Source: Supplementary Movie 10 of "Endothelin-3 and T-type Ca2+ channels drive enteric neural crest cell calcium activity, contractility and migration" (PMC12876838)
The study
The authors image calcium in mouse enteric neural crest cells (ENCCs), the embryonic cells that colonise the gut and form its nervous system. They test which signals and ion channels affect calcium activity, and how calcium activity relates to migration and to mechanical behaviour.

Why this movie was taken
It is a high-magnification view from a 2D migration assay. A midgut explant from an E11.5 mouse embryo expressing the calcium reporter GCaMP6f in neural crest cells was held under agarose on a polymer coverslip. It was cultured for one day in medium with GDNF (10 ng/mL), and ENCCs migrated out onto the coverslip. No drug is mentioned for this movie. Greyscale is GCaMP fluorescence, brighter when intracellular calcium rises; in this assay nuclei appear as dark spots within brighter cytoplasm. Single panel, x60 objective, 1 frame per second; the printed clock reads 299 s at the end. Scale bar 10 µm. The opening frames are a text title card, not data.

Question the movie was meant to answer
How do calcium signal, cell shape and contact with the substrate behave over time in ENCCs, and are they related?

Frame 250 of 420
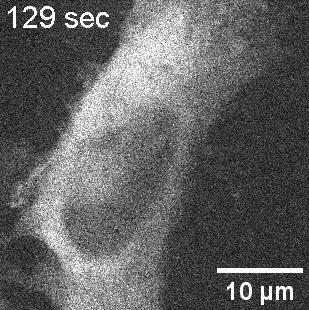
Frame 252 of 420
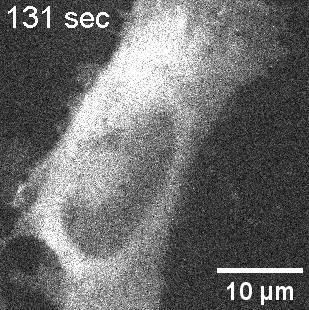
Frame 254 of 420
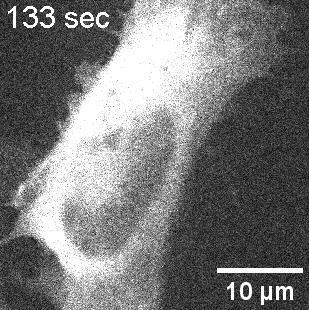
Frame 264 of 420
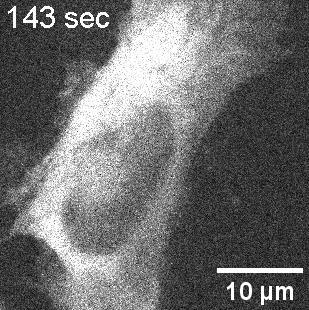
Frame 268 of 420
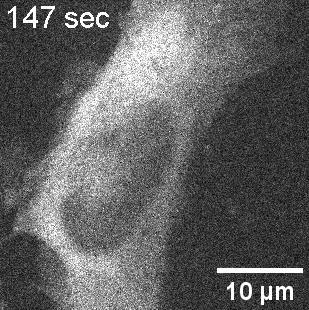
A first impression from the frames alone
Abrupt lamellar recoil begins about 34 s after the calcium peak, not during the transient. Seen: the GCaMP signal surges from about 127-130 s, peaks at 135-136 s and is near its earlier level by about 150 s. The lamella still holds then. From 169-170 s it recoils 4-6 µm in about 6 s and slows, while the cell body shifts the other way. Known: calcium can raise myosin activity and activate calpain. Inference: the fast, slowing recoil and the opposite body shift look like release of a tensed attachment. The long gap would need a slow intermediate, such as adhesion weakening or tension build-up, or it is coincidence. The gap is longer than expected if peak calcium broke adhesions directly. There is only one full pair, and the title card already names the sequence; the lag and recoil shape are the less expected parts.

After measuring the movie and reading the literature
Cell edge snaps loose after calcium pulse ends
In one filmed gut-colonising cell, a broad sheet of the cell edge stayed largely in place through a calcium pulse and for about 20 seconds after it, then snapped back within seconds while the cell body moved the same way, as if a stretched attachment had given way; a single event cannot show that the pulse caused it.

The causal claim is untested: the movie holds one main-cell calcium pulse and one recoil, and no shuffled-time test is possible on one event. What can be judged is the timing and the mechanics.

An enteric neural crest cell holds a thin, wide lamella on its right side. A calcium pulse peaks at 135-136 s and is over by 150 s. The abrupt recoil starts at 168-169 s, and the wide part of the edge moves 4-7 µm in about 7 s. The largest inward step of the whole movie lies in this window in 12 of 14 edge tracks, and the recoil slows as it goes in 11 of 14. Those tracks all describe the same event.

The first reader's timing and size are right. Two points need narrowing. The body does not move opposite to the edge: nucleus and left border both shift left, with the recoil, by 1.4 and 0.7-1.5 µm. And the lamella does not hold perfectly: most rows are slow, but one row creeps in at 75 nm/s during the gap.

If an anchor on the right gives way, what it held should spring left, least far from the anchor, as measured. Thin strands remain over the vacated substrate. Release of a tensed attachment is the best reading, but tension and adhesion were not imaged.

The link to calcium is weaker. The nucleus and left border were creeping left before calcium rose. Comparing after with before the pulse, 4 of 14 tracks are faster inward, 3 slower or reversed and 7 unchanged, so no consistent speed-up. Coincidence and a delayed calcium effect are about equally likely. Direct breakage at the calcium peak is unlikely. In Movie 11, one cell with eight pulses, nucleus centroid speed peaks about 8 s after the pulse (p = 0.005), but the left border shows nothing significant, and 6 of 8 events are faster than before the pulse at both 2-20 s and 24-39 s. That movie suggests a quicker typical response without excluding a late one.

The paper already presents this event as calcium-linked detachment, with n = 4 noted and actomyosin or calpain offered. Figure S17a carries stamps from which a roughly 40-s gap to 'retracted' can be read, while its legend says 'immediately'; Fig. 7 gives no timing. New here is only the measured lag and recoil shape in one cell. Traction bursts preceding adhesion sliding are known (PMC11217342). The authors' other three events would be the first test.

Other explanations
1. Coincidence, a pre-loaded lamella failing at its own time (about 45%): creep of the nucleus and left border preceded the pulse; one pulse, one recoil; the clip was chosen for the sequence. A recoil placed at random would fall within 34 s after the peak about 11% of the time (arithmetic), which selection makes uninformative. Against: three further events reported, unseen.
2. Direct breakage by peak calcium (about 5%): against it, the 33-34 s lag and about 19 s after recovery. For it, slow retreat of one edge row (125) in the gap, so weakening could have begun earlier.
3. Active contraction without detachment (about 15%): body direction, deceleration and strands argue against it; 3 of 14 tracks fit a straight ramp better, and no adhesion marker was imaged.
4. Pull by the flashing region below (about 5%): its second flash starts at about 180 s, after the recoil; no comparable recoil followed its flash at 50 s.
5. Stage shift, focus change or splice (<2%): checks.
Rivals 1, 2 and 4 compete with a delayed calcium contribution; 3 and 5 concern whether there was a detachment.

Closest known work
Nearest: PMC12876838 (source, passages and figures opened): same event and same claim. Left as new: only the measured 33-34 s lag to abrupt onset, the recoil shape and the same-direction body shift, in 1 event.
PMC11217342 (passages opened): a local myosin traction burst precedes focal adhesion sliding and disassembly after optogenetic KANK1 activation. Same logic of tension then detachment; different trigger, no calcium transient.
PMC5309899 (passages opened): RhoA activation raises traction over tens of seconds; no calcium, no detachment.
PMC7159923 (passages opened): calcium influx drives adhesion disassembly through ORP3/IQSec1, on minutes after thapsigargin; no recoil timing in the passages read.
PMC4032497 (passages opened): spontaneous calcium oscillations in migrating astrocytoma cells; no single-event lag in the passages read.
PMC4482413 (passages opened): TRPM4, adhesion turnover and contractility; cites a 2002 paper on calcium oscillations triggering adhesion disassembly, not opened.

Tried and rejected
Went against my reading or my first draft: (a) the gap is not a clean hold, as row 125 retreats at -75±11 nm/s and 4 of 14 tracks are faster inward than before the pulse; (b) I had quoted 'five of five' tracks for the largest step, and all tracks give 12 of 14; (c) the exponential loses in 3 of 14; (d) in Movie 11, centroid speed at 24-39 s exceeds the pre-pulse speed in 6 of 8 events, the same count as at 2-20 s, although the 24-39 s mean is not raised against redrawn times (p = 0.43), so Movie 11 does not rule out a late response; (e) the Movie 11 left border shows no significant response (p = 0.51) and single-event lags scatter. The drawn nucleus outline may also shift with brightness during a pulse, which could favour short lags.

Methods replaced: fixed-threshold edge tracker by a local half-level tracker, noisy before recoil at rows 75, 125 and 140; nucleus registration stuck at zero, redone. The lamella tip leaves the frame at the top and was not tracked. Movie 11 pixel size is about 90 px per 10 µm; earlier speeds in checks used a provisional size, so only timing is used. Stage drift and splicing rejected.

